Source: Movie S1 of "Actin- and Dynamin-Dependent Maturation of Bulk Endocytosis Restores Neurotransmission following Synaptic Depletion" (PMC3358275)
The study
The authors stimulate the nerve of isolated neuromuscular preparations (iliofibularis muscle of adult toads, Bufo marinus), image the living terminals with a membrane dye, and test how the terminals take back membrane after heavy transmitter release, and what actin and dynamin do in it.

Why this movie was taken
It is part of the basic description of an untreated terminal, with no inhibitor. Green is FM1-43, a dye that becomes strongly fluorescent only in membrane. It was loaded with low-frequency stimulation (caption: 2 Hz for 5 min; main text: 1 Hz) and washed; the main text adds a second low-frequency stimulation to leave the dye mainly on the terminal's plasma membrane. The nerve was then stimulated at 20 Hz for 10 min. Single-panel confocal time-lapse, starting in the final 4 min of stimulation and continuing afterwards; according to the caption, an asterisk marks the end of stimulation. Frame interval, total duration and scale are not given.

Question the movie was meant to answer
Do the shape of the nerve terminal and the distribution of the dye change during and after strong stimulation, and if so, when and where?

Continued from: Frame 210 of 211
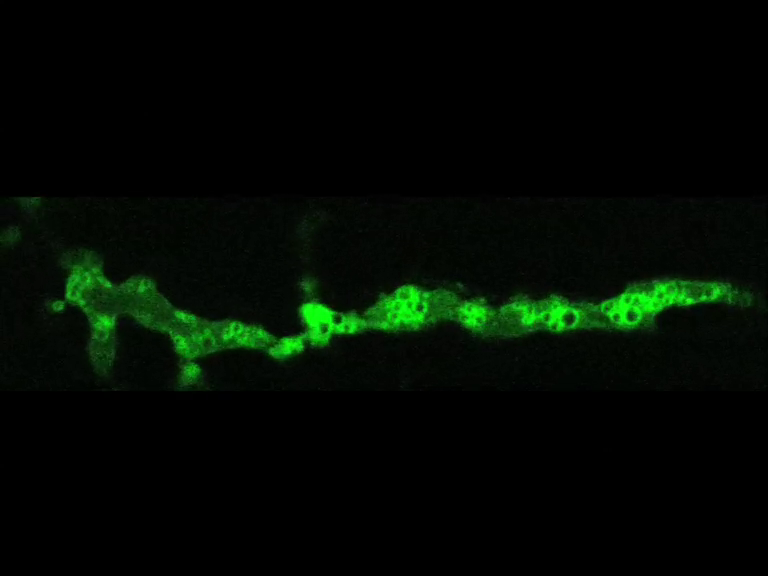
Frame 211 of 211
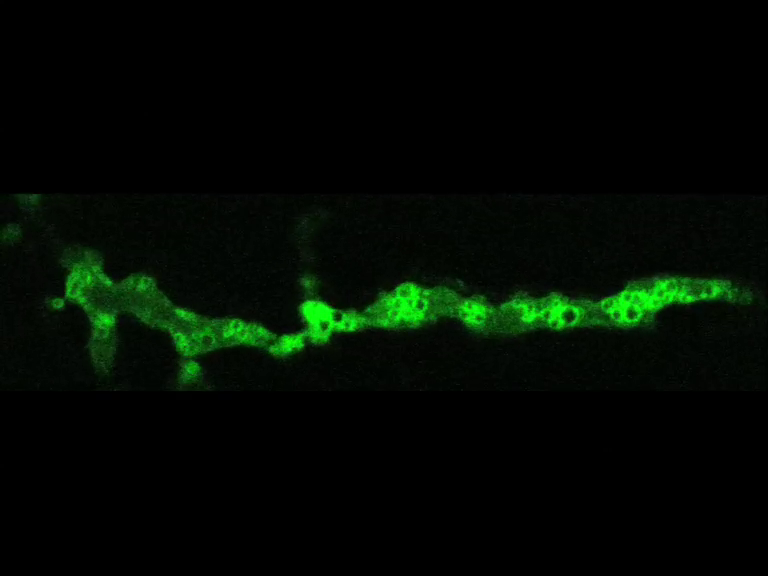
The terminal does not visibly reorganise in this last step: its dye-bearing membrane stays as rings around unstained cores, packed into the same clusters. The large core of the middle-branch cluster keeps about its size. The distal one looks slightly smaller and less dark, but its neighbours also blur as the whole branch shifts a little, so focus or movement explains this better than a vacuole shrinking or fusing. The compartment in the notch beside the bend also persists.

The movie therefore ends with much of the dye-bearing membrane in vacuole-like compartments, probably formed by bulk retrieval of surplus surface membrane. Clumping began just after the 20 Hz train ended, mainly in the middle and distal branch, and clear vacuoles appeared later along most of the terminal. The terminal also swelled after the train, most at its constrictions, and has since returned close to its earlier width. Cytoplasm between clusters is dimmer than the clusters but still clearly brighter, in most places, than before haze spread from the bend. Whether that diffuse stain is a rebuilt vesicle pool or dye on other internal membranes was not shown.

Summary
A motor terminal releases acetylcholine by fusing vesicles with its surface and must then retrieve the added membrane. This toad terminal begins as a chain of varicosities with fairly even FM1-43 stain (frame 1), and late in the 20 Hz train its shape changes little. Just after the end of stimulation (frame 73), dye-bearing membrane gathers into coarse patches, which by frame 96 are compact internal masses separated from a thin surface rim by dim cytoplasm. Bulk retrieval of surplus membrane probably does this. Meanwhile the terminal swells, gradually and most at its constrictions, to a peak at frames 124-128, when the broad branch covers about 30% more area. From frames 129-130 it narrows again, close to its earlier width by about frame 162. As it narrows, haze spreads from the bend and the rim fades; the masses resolve into rings. By frames 194-211 the clusters are honeycombs of vacuole-like compartments, still in place, in cytoplasm that keeps some diffuse stain. The frame interval is not given. If filming began four minutes before the mark and frames are evenly spaced, it is about 3.3 s, so the swelling peaks about three minutes after firing stops.

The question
Yes, both change, and mainly after stimulation. Dye distribution: even stain (frames 1-73) becomes patches (from about frame 74 distally, 80 in the middle branch), internal masses plus a surface rim (frame 96), and vacuole-like rings (clear from about frame 141). The bend, middle and distal branch accumulate most; proximal regions show fewer, later rings.

Shape: swelling starts at the necks around the end of the train. From frame 72 to 128 the neck beyond the bend widens by about 70%, the distal segment by nearly half and the large varicosity by about a fifth; all then narrow. Focus drifted at some steps, but the width rose and fell gradually while a focus-sensitive side structure stayed mostly steady. In the companion movie of a cytochalasin D-treated terminal, filmed from the end of the same stimulation, neither patches nor widening appear, so both probably need actin. A single section cannot give volume, and the early train and resting state were not recorded.

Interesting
First, the masses form at fixed places, mostly in the middle and distal branch, whereas the swelling involves the whole terminal and the proximal lobe swells with few masses. Local release or retrieval capacity may set the mass sites. I am confident of the pattern, less of its cause. Mapping release with a pHluorin or local calcium imaging, alongside active-zone labelling, would test it; fast z-stacks would show whether volume or only surface area grows.

Second, haze appears at the bend at frames 129-130, spreads both ways in order of distance and persists, and the swelling starts to subside in the same frames. I am confident of the coincidence, not the link. Vesicle budding, light damage or a leak at the swollen bend could explain it. Lower laser exposure would test damage, an added membrane-impermeant dye would test a leak, and a second stimulus would show whether the diffuse dye lies in releasable vesicles.

Third, the dark core of one middle cluster widens at frames 194-200, long after firing stopped and before focus clearly moved; the larger distal core appears in a focal step (frames 203-204). Some vacuoles may fuse or take in fluid; confidence is moderate for the first and low for the second. A fluid-phase dextran present during stimulation, or added afterwards, would show when the cores sealed, and electron microscopy would separate them from mitochondria.

